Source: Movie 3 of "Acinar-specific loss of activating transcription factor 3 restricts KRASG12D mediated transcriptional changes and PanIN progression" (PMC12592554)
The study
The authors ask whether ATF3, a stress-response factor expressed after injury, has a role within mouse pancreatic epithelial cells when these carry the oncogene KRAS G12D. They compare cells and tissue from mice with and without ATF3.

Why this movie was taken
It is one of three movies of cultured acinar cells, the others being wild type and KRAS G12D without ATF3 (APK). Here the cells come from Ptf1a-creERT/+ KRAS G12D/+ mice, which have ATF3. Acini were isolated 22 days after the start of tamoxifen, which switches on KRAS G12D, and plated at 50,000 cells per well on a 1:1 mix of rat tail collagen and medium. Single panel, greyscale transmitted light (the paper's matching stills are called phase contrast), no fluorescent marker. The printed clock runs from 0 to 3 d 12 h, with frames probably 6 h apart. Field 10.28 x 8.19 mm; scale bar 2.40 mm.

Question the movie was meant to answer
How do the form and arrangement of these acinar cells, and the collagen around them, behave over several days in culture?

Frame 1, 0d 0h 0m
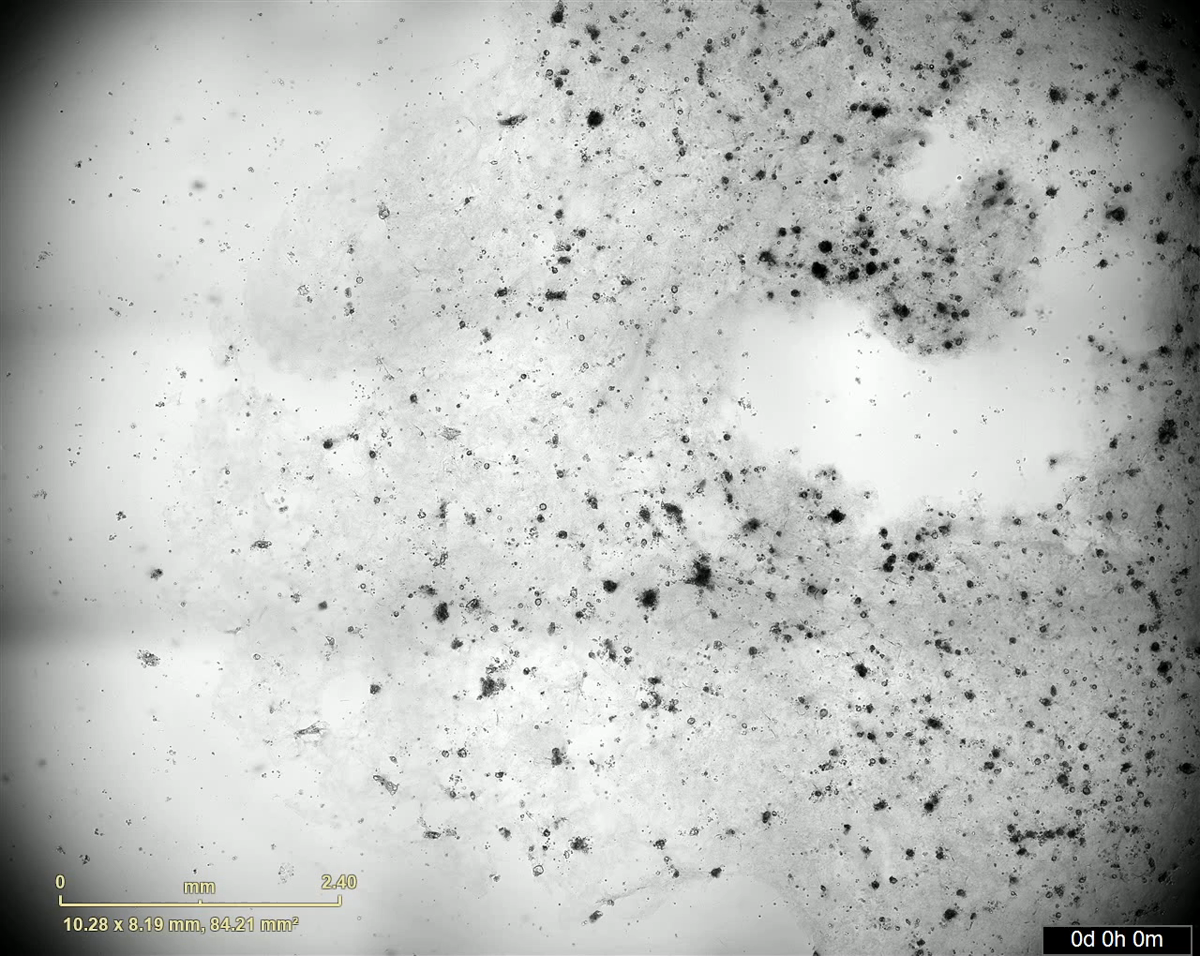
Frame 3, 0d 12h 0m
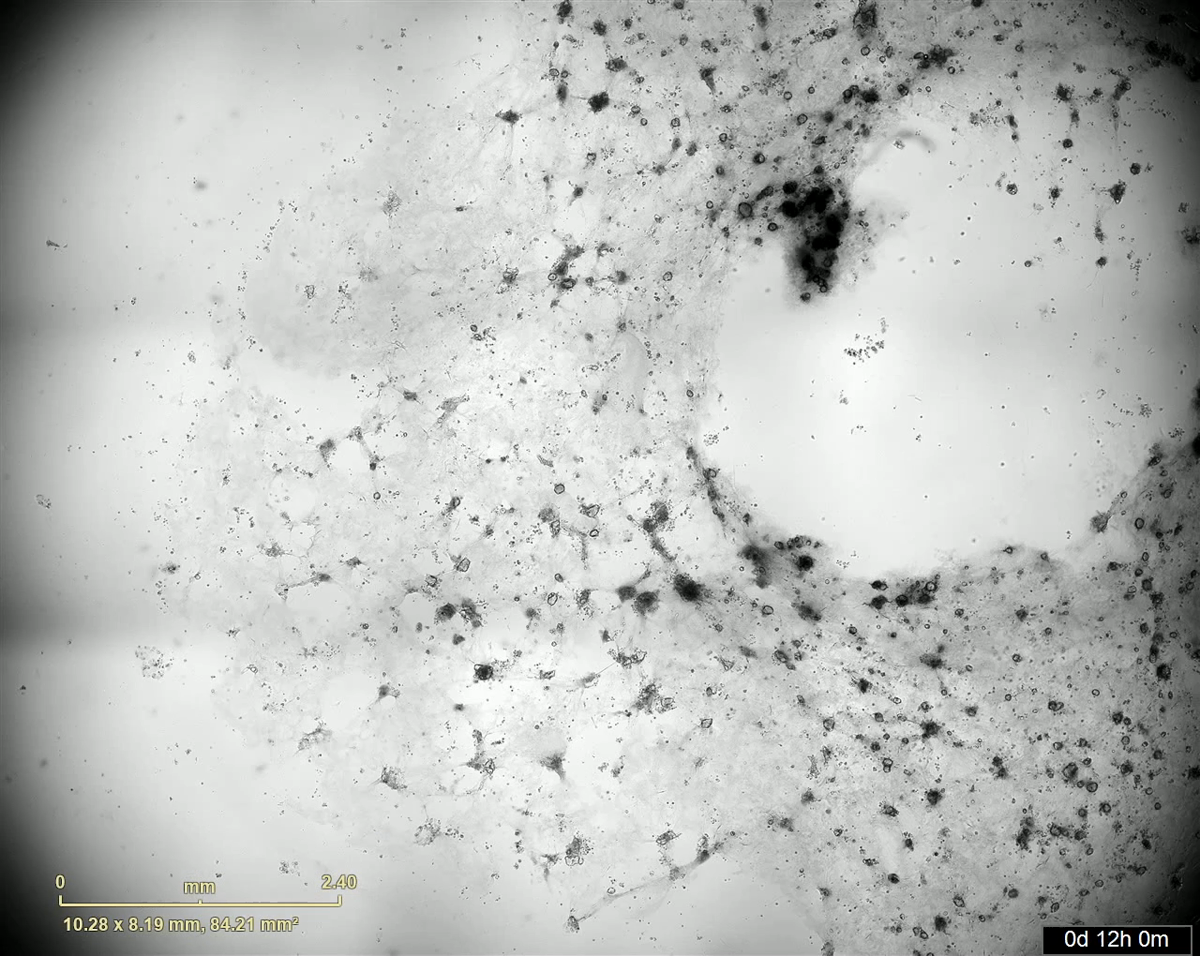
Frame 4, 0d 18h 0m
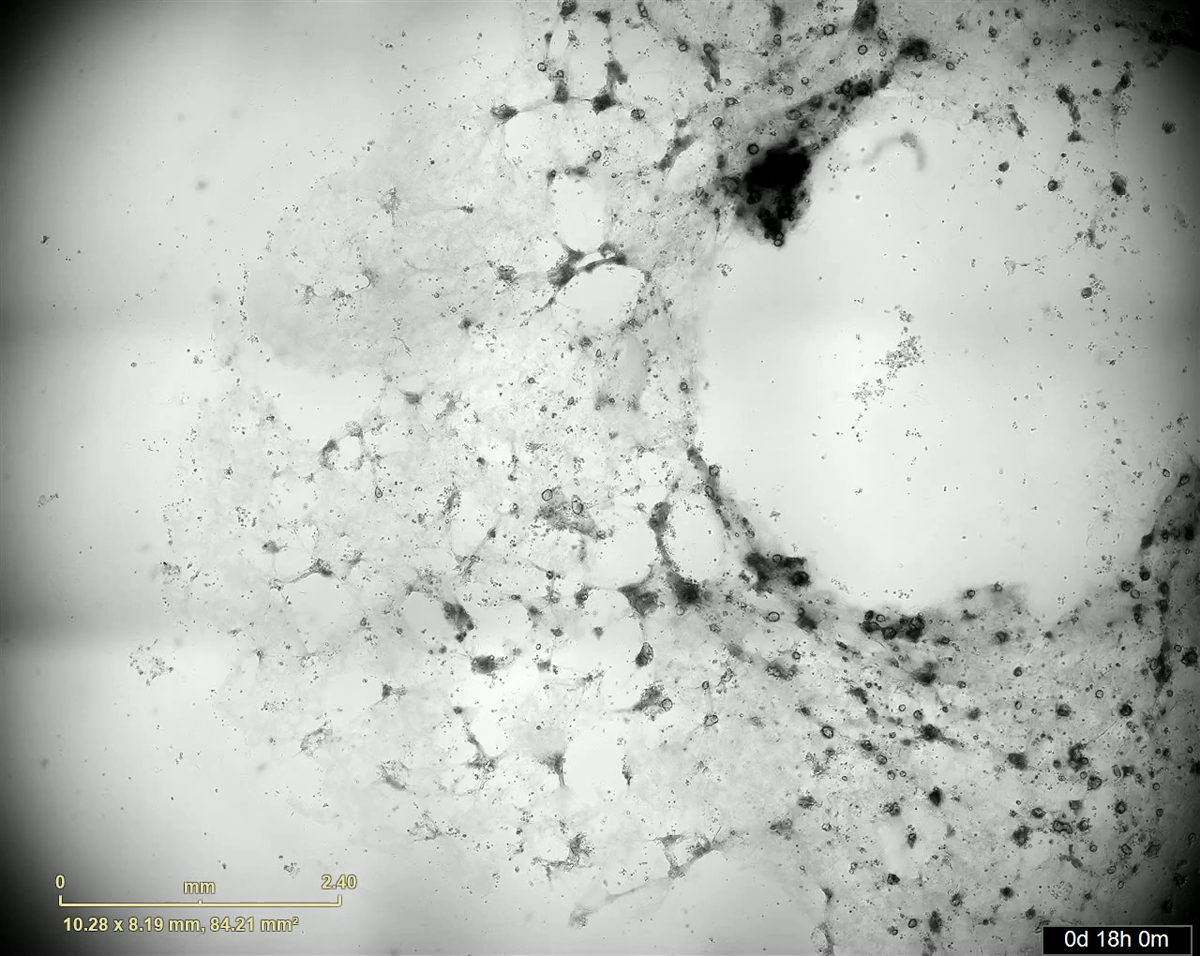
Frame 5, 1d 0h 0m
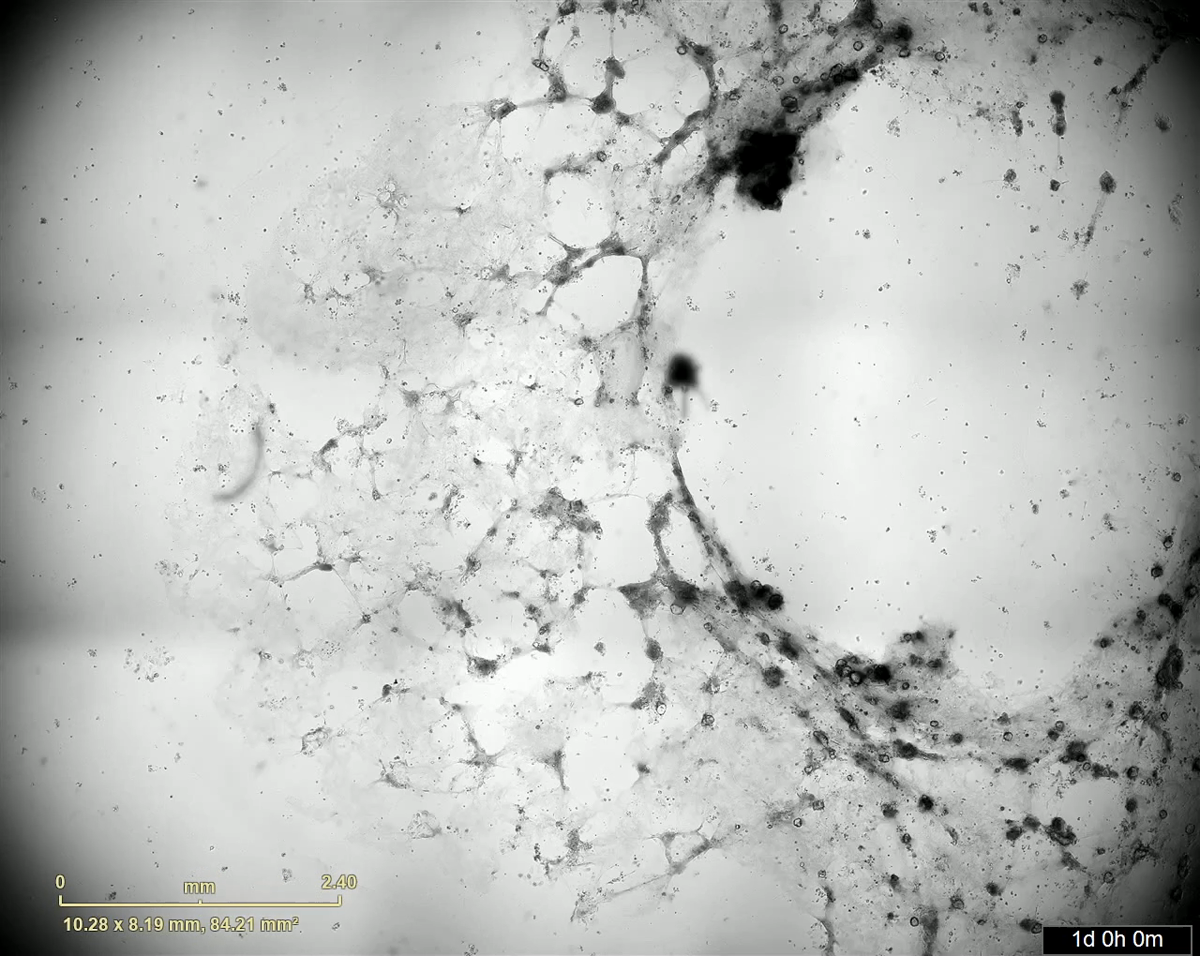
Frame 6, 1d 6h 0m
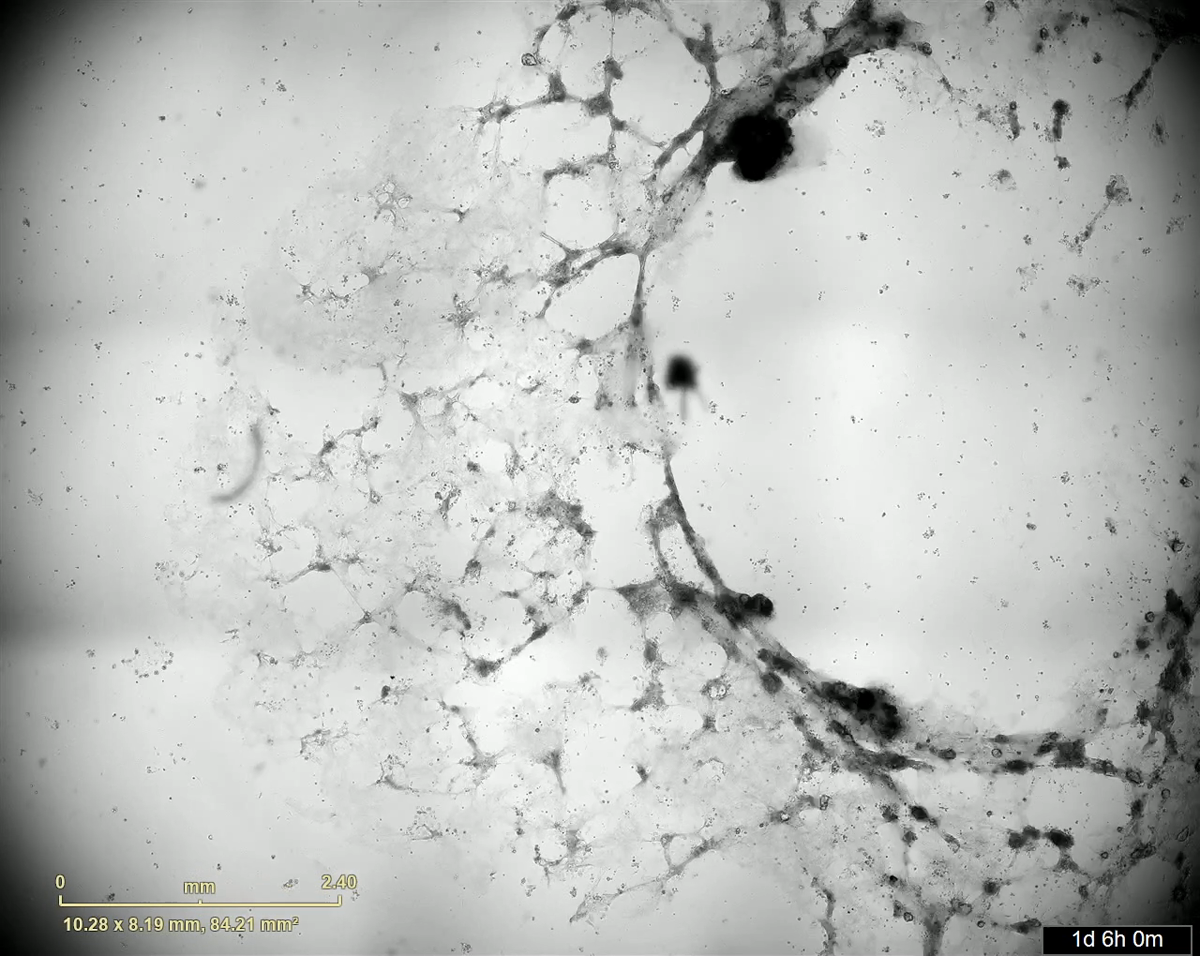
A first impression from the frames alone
Acinar culture contracts and tears its collagen within the first 6-18 h. Frames: the cell-loaded tongue is already smaller at 6 h, becomes a dense mass by 12 h, and the thinner sheet is perforated by 18 h. Clusters move with the gel. Knowledge: intact acinar cells are polarised secretory cells, and millimetre-scale collagen contraction is better known from fibroblasts and stellate cells. Inference: either KRAS G12D/ATF3 epithelium gains strong actomyosin traction very early, before clear duct-like form, or a few co-isolated mesenchymal cells do the work. The second would change how any genotype difference in these movies is read.

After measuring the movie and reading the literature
KRAS-mutant pancreas culture pulls its collagen together
In the one KRAS G12D collagen movie (1 of 1), the collagen sheet is drawn into cords and torn within about a day of the movie's start, which the paper's figure labels culture day 2, while one wild-type and one ATF3-less well tear only later and locally; the images do not show which cells pull.

What could not be tested comes first: there is no inhibitor, cell-free gel, sorted population or label, and only one movie per genotype. Cause and motor are therefore inference.

The event itself is real. In the KRAS G12D well a lobe of cell-loaded collagen draws back, its part beyond a fixed line falling from 2.39 to 1.40 to 0.44 mm2 in 12 h and vanishing by 18 h, leaving a dense mass. The lower rim retreats 0.73 mm in 18 h. In the first 6 h, 51 of 113 reliably tracked objects move more than 50 um, and triangles between neighbours shrink more often than they grow (47 against 21); by 36 h none of 93 moves that far. More than half of the objects could not be tracked both ways at first, so these are lower-quality numbers for the fastest regions. Holes appear from 12 h and the sheet becomes a net of cords. Drift is too small to matter.

Two parts of the first reading fail. The clock does not start at plating: Fig 2B labels the matching still Day 2 and the frame one day later Day 3. And ring-like structures are already present at clock 0 and plain by 12-18 h, so contraction is not shown to precede duct-like form.

By eye, both other collagen movies show the same local tearing later: wild type from about 2 d 6 h, APK from about 1 d 6 h. KRAS is thus not needed for it. In the first 18 h neither shows large-scale movement (wild type 1 of 1,055 and APK 0 of 231 consistent track steps above 50 um). That filter is insensitive to small pulls: it also misses most of the visible late wild-type tearing. Wild type is at least as dense in objects as KRAS, but APK is far sparser, so the ATF3 comparison is confounded.

Who pulls is open. The digest is unsorted, and the paper's acinar RNA tables contain B-cell, adipocyte and blood genes, so the preparations were not purely acinar. Stroma-type genes vary between mice without following genotype, and no stromal or contractile marker I searched is a listed difference. CK19-positive structures lie in the compacted matrix.

The paper pictures the product as collagen accumulation. The movie adds that it arises at least partly by gathering existing gel; new deposition was not tested. Collagen remodelling by ROCK-activated pancreatic cancer cells is known. This is a modest new case of a known kind.

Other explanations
1. Passive relaxation or detachment of a torn gel. For: gap and free edges exist at clock 0; no cell-free gel shown. Against: it continues for about a day, forms nodes at clusters away from the gap, and the WT and APK gels with free edges keep their outlines for 18 h. Sole cause about 12%; helps about 70%.
2. Proteolysis. For: sheet is lost and holes form. Against: neighbouring objects approach each other (47:21, 23:5, 17:6). Sole cause about 3%; a share in tearing is untested.
3. Density. WT has more dark objects (667, 2.72 mm2) than KRAS G12D (561, 2.32 mm2), yet 0 of 382, 1 of 353 and 0 of 320 consistent tracks move >50 um in the first three intervals. So density alone does not explain WT vs KRAS. APK has 198 objects: confounded. APK consistent tracks >50 um: 0 of 89, 0 of 75, 0 of 67; before the neighbour filter 5 of 94, 7 of 82, 10 of 77, so some real local movement in APK may have been filtered out. The filter also gives only 1 of 207 (10 of 216 before it) in WT at the last interval, when holes are visibly opening: it misses small local pulls, and 'still' means no large-scale movement.
4. Genotype effect (KRAS with ATF3 raises traction): right direction in 1 well each; gel outline, thickness and prior tears differ. About 40% that it would survive a matched, replicated test.
5. Drift, focus, splice: rejected.

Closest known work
PMC12592554 (source, opened): same movie; reports collagen accumulation, not contraction or its timing.
PMC5286371 (nearest other paper, opened by passages): ROCK activation makes mouse PDAC cells remodel collagen through actomyosin force and collagenolysis. Same: pancreatic tumour epithelium can remodel collagen. Differs: established cancer cells with forced ROCK, no mm-scale tearing. Left as new: only the time course of mm-scale gathering in a primary KRAS G12D acinar culture, with an unknown motor.
Abstracts only, not opened: PMC12037226 (ECM mRNA rises in KC acinar organoids), PMC3972096 (breast epithelial cells and collagen), PMC6702460 (fibroblast gel contraction). Papers recalled on mammary acini joined by collagen lines were not found.

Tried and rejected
Texture threshold for bare area: debris fragments the gap and it counts area outside the gels; replaced by flat-fielding. First tracking crashed; second overestimated steps; replaced by two-way, neighbour-checked tracking. 24 h rim figure withdrawn. Spindle-cell search inconclusive. Automatic matching of stills impossible because figures are not on disk; matched by eye.

